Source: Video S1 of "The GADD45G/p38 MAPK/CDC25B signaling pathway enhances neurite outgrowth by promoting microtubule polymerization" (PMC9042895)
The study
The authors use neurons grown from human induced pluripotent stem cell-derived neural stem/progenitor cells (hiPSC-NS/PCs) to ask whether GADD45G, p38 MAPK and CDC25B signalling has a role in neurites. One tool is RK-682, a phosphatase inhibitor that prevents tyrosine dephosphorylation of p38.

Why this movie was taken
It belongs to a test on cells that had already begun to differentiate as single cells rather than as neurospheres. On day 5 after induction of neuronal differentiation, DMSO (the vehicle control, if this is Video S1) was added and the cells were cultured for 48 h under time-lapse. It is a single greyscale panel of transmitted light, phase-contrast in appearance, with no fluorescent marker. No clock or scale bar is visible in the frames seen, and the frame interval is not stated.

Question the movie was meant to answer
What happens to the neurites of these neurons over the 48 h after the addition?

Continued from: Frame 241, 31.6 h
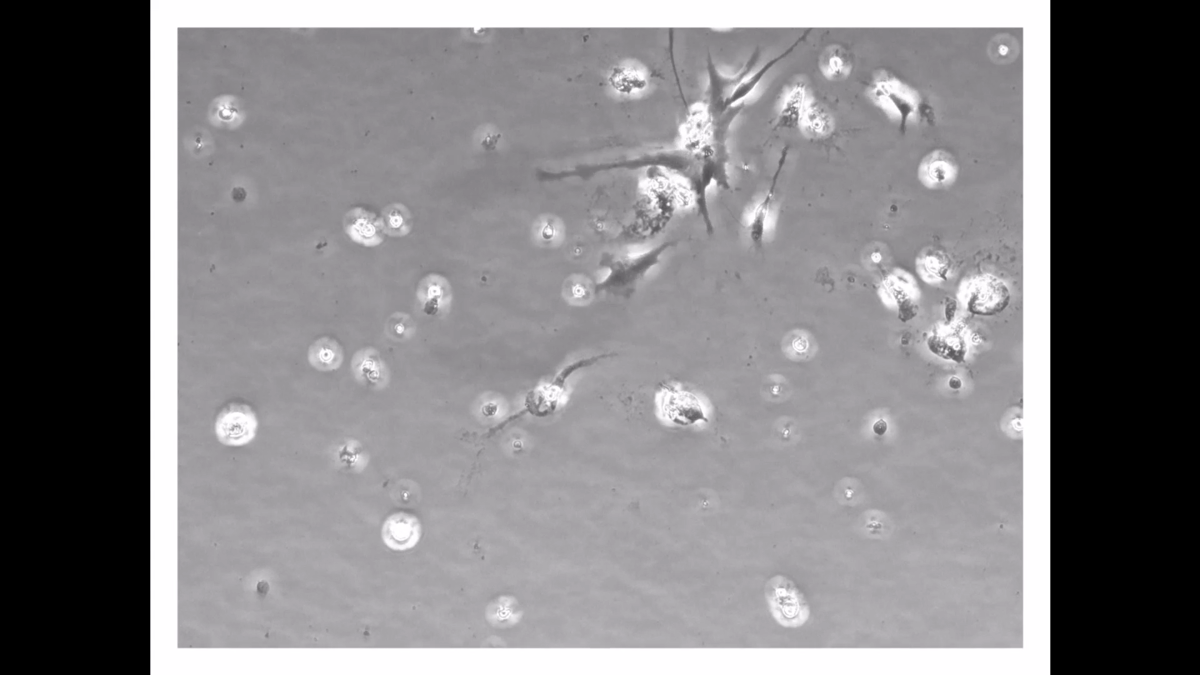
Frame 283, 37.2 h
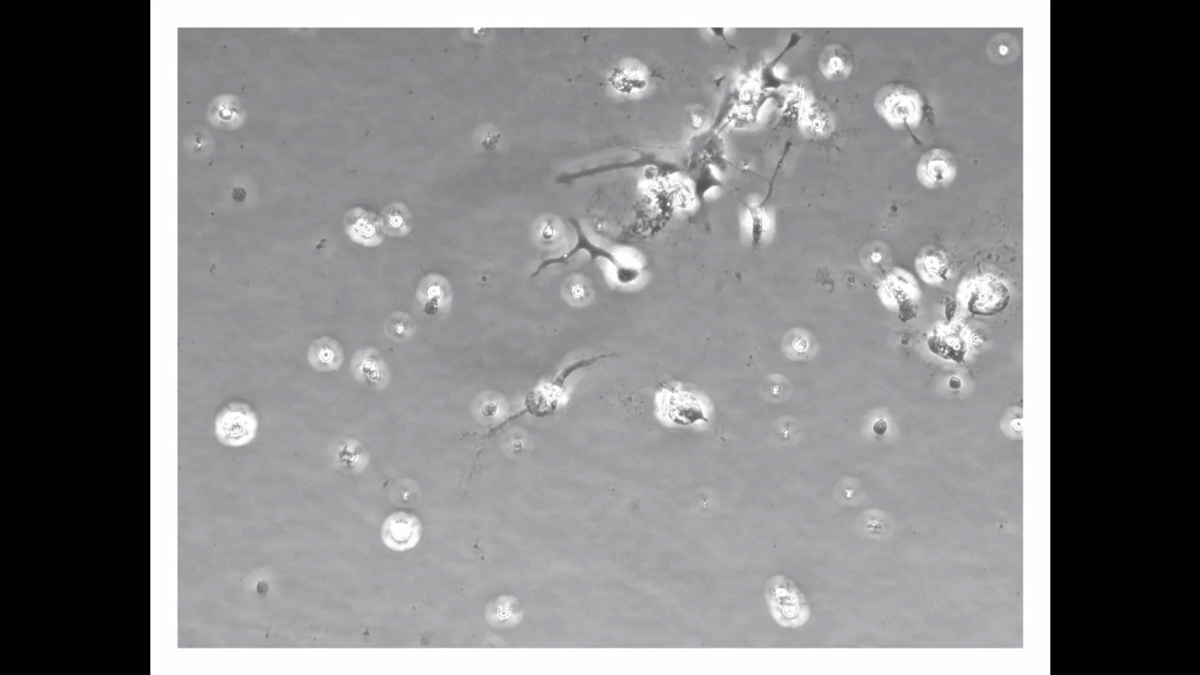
The neuron that left the group is repolarising. From its flattened, several-pointed shape at 31.6 h it becomes bipolar within about an hour, and by 34-35 h the process pointing away from the group has lengthened and forked. The opposite process shortens from about 35.6 h and is gone by 36.8 h as the soma rounds up behind the fork. Consolidating one leading process while the rear contracts probably reflects a shift in microtubule support and actomyosin pull, and could precede translocation.

A neuron enters from above by 32.0 h and its processes meet the group's upward ones. The group's upper somata then reverse their earlier drift and move outward along the upper process, reaching the neighbouring granular pair by about 36 h and stretching the aggregate. That process shortens to a broad tip, the fine upward neurite is lost, and the lateral process shortens modestly. A short lower process withdraws, re-extends at 35.3 h and withdraws again.

The former cluster cell extends its process until about 35 h, then rounds up by 37.2 h, leaving a thin thread. The stalled neuron stays in place.

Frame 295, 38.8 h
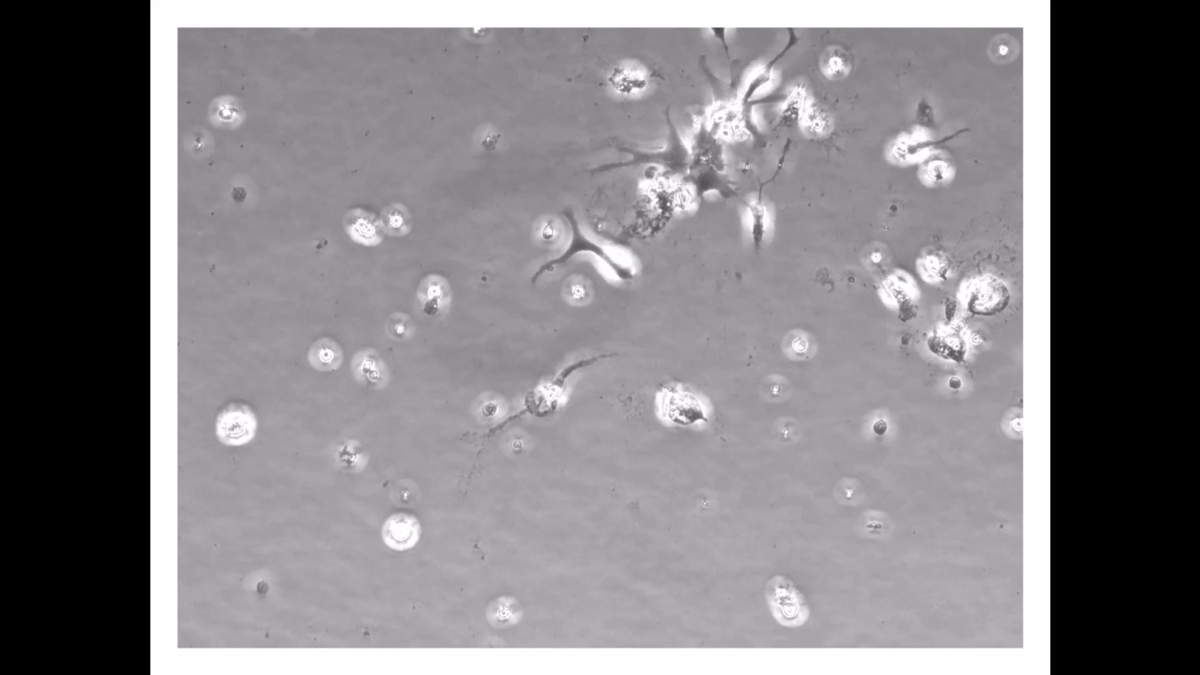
The group's neurons are redistributing growth among several processes rather than losing it overall. The lateral process retracts steadily and its broad end thins into fine prongs, while a new branch appears near its base by 38.0 h and lengthens by 38.8 h. A shift of microtubules and membrane supply to the branch could explain this. The upper somata separate and change shape, and by 38.8 h several processes radiate from them, including one toward the granular pair. A lower process spreads toward the stalled neuron from 37.7 h, but its downward offshoot comes and goes, so adhesion there remains unreliable.

Two rounded neurons recover. The one that left the group elongates along its shaft and keeps its fork, but its cell body barely advances, so the expected translocation has not followed. The former cluster cell loses its thread by 38.0 h, then quickly extends a process in a new direction by 38.8 h: its rounding was reversible repolarisation, not death. The isolated bipolar cell, by contrast, shows no sign of recovery.

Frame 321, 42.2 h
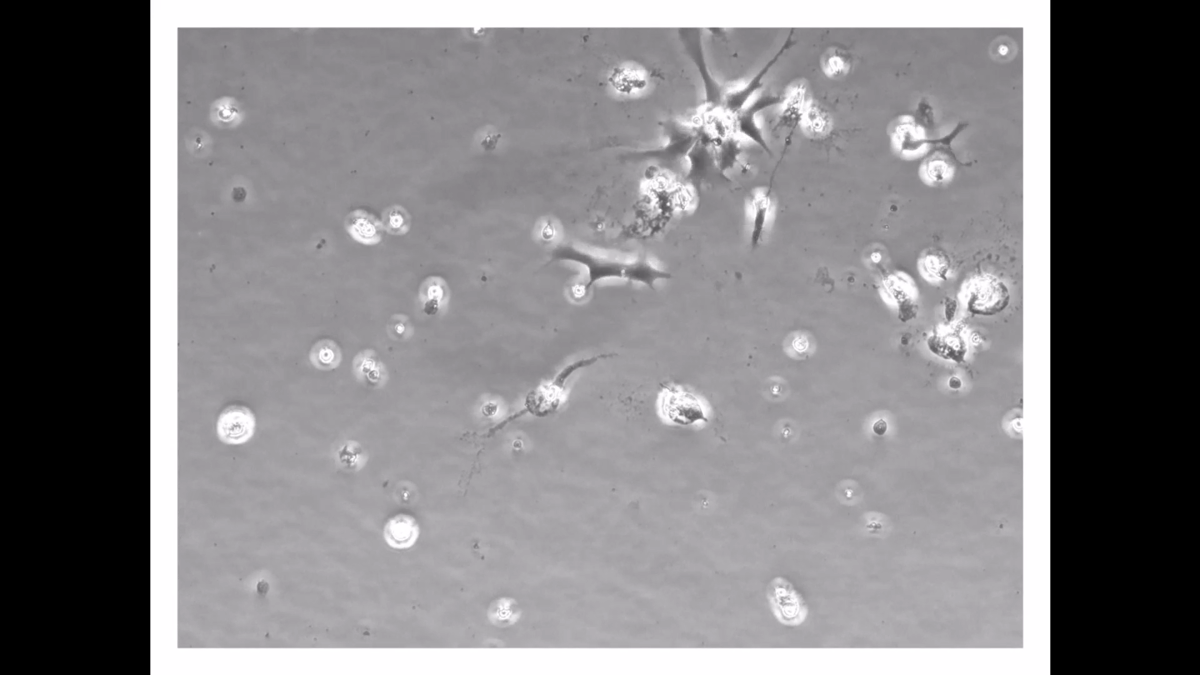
The neuron that left the group resets its shape completely and then spreads again. It still has its fork at 39.2 h, has pulled it in by 39.6 h leaving thin strands, is a smooth, phase-bright sphere by 40.0 h, starts flattening by 40.7 h, and is elongated with several points by 42.2 h. Such brief, complete rounding could be mitosis, which would make it a progenitor rather than a postmitotic neuron, but no cleavage or second cell is seen as it flattens. Strong cortical contraction with adhesion loss could look similar, and the strands left along the old fork fit retraction.

The group gathers into a compact star, with broad processes radiating upward and toward the granular pair while its lower edge spreads into a short fan. The branch near the lateral process's base is gone by about 40.5 h, so any shift of supply toward it was temporary. The stalled neuron loses its side strand toward the group around 40.5 h and its trailing process straightens, evidence that the strand was pulling sideways. The former cluster cell's new process forks, extending its recovery.

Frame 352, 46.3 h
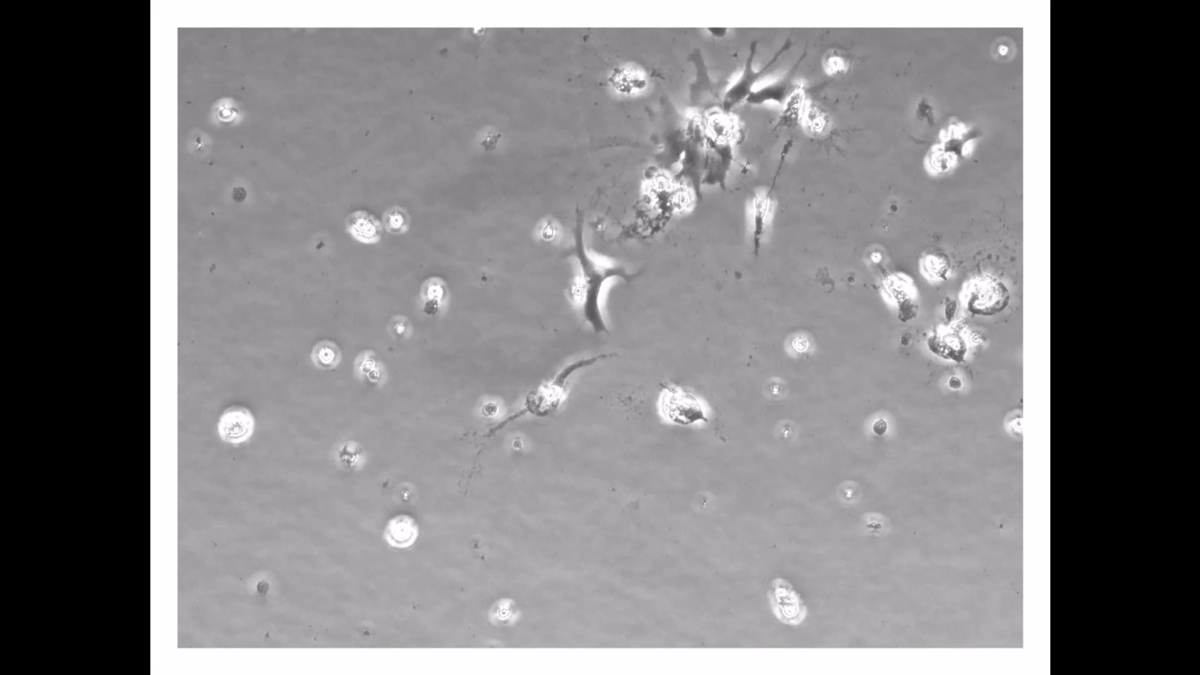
The group's neurons are trading narrow neurites for broad, short-lived spreading, and their outward reach again fails to last. The lower fan broadens by 44.3 h and sends a narrow process beside the granular clump, but this is gone by 46.3 h. The lateral process withdraws to a faint trace, while the upper cells elongate beside the granular pair. Actin-driven spreading probably outpaces stable adhesion and microtubule support.

The neuron that left the group becomes three-pointed by 42.7 h, then turns its long axis roughly a quarter turn. Its lower tip advances in the direction of the inert bipolar cell until about 45.6 h, then shortens as the upward process lengthens. It still looks like a single cell, which weakens the mitosis reading without excluding it.

The former cluster cell extends until 44.3 h, then contracts by 44.7 h, so its recovery was temporary. The stalled neuron's trailing process thickens near the granular pair, perhaps through added cytoplasm, but its soma barely moves.

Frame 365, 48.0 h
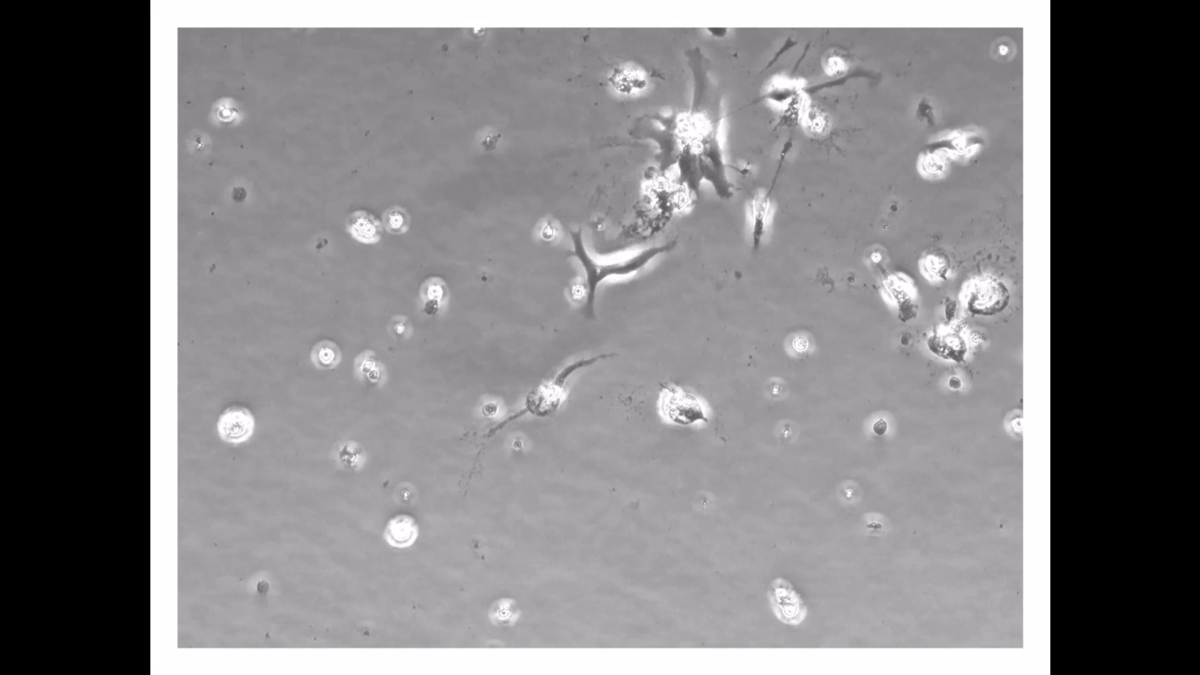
The neurons are still remodelling at 48 h, with cell movement redistributing their processes. An upper cell of the group elongates until 46.8 h, bridging to the granular pair. By 47.2 h a soma sits beside that pair, drawn to a thin thread toward the group, while its outward process lengthens by 48.0 h: probably translocation, with a leading process growing as the rear thins. A phase-bright round cell appears at the group's upper edge at 47.2 h and merges back into it by 48.0 h, perhaps a neighbour recoiling. The lower fan narrows into pointed processes.

The neuron that left the group briefly extends its lower tip, then shortens it as its side process grows strongly toward the granular clump, suggesting polarity has switched again. The cell I take to be the former cluster cell elongates anew, so its contraction was reversible. The stalled neuron stays in place with an active soma, while the isolated bipolar cell keeps the fixed outline it has had for most of the movie and is probably dead.

Over 48 h, neurites neither grew nor retracted uniformly; any p38 effect requires comparison with the other treatment.

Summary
Neurite length reflects a balance between growth-cone adhesion and microtubule support, which favour extension, and actomyosin pull, which favours retraction. Cell-body movement also redistributes cytoplasm between processes. In this sparse culture, polarised neurons first extended and retracted side by side (0-4 h). Somata then travelled along neurites and the contacting group compacted, losing its longest process at about 10.7 h. Outgrowth resumed by 16.2 h, and several growth cones narrowed or shortened around 19.4 h. They recovered on surviving shafts within about an hour, giving long, well-separated processes at 22.5 h. From about 25 h, retraction, regrowth and migration took turns: one neuron left the group at 30-31 h, repolarised, rounded at 40.0 h and spread again. At 48.0 h it is three-pointed, while the group carries mostly broad, short processes. The isolated bipolar cell lost its leading tip by 2.4 h, swelled at the soma from about 5 h and then hardly changed, so it was probably dying rather than stable.

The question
The movie answers partly. Neurites persist as a feature of the active neurons, but individual ones are mostly short-lived: they extend, retract, branch and regrow, with no uniform response across the culture. The frame at 22.5 h shows strong outgrowth; those at 38.8 and 48.0 h show long processes replaced by shorter, broader ones in the group, while the separated neuron still extends processes. Continued remodelling fits a vehicle control but does not prove it. In the companion movie, a much closer view beside a dense cell mass, one long neurite is held from about 26 to 48 h while a neighbour withdraws and regrows, so that single field gives no clean contrast. Only a handful of neurons are active here, somal translocation changes apparent neurite length, and p38 activity is invisible. A drug effect needs confirmed treatment labels and measurements from many matched fields.

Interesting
1. Growth cones on separate neurons narrowed in the same image at 19.4 h, then recovered. The field jumped in that image, and the companion movie jumped at the same time point, so the plate was probably handled. Collapse that only pauses a neurite is known in NG108-15 cells (PMC3705140). Confidence is moderate for handling, low for it causing the narrowing, because growth cones here also narrow and spread without it. Undisturbed cultures and deliberate mock handling, with actin and microtubule reporters, would test this.

2. The bipolar cell's movement fell to background level after about 4 h, while a dome on its soma widened by about half between 5.5 and 16.2 h and its beaded remnants stayed in place. Another unmoving-looking neuron, the stalled one, kept an active soma. The bipolar cell is therefore probably dead or dying; confidence is moderate to high, limited because blebbing can be reversible in stressed neuronal cells (PMC10329692). A viability dye and mitochondrial potential imaging would decide, and would show whether such cells bias neurite counts.

3. The neuron that left the group pulled in its fork by 39.6 h, rounded fully in the 40.0 and 40.4 h images, and was flattening by 40.7 h. This could be strong cortical contraction or attempted division by a residual progenitor. I favour contraction, with low confidence, because no daughters were resolved. A histone reporter, followed by staining for βIII-tubulin, SOX2 and phospho-histone H3, would distinguish them.

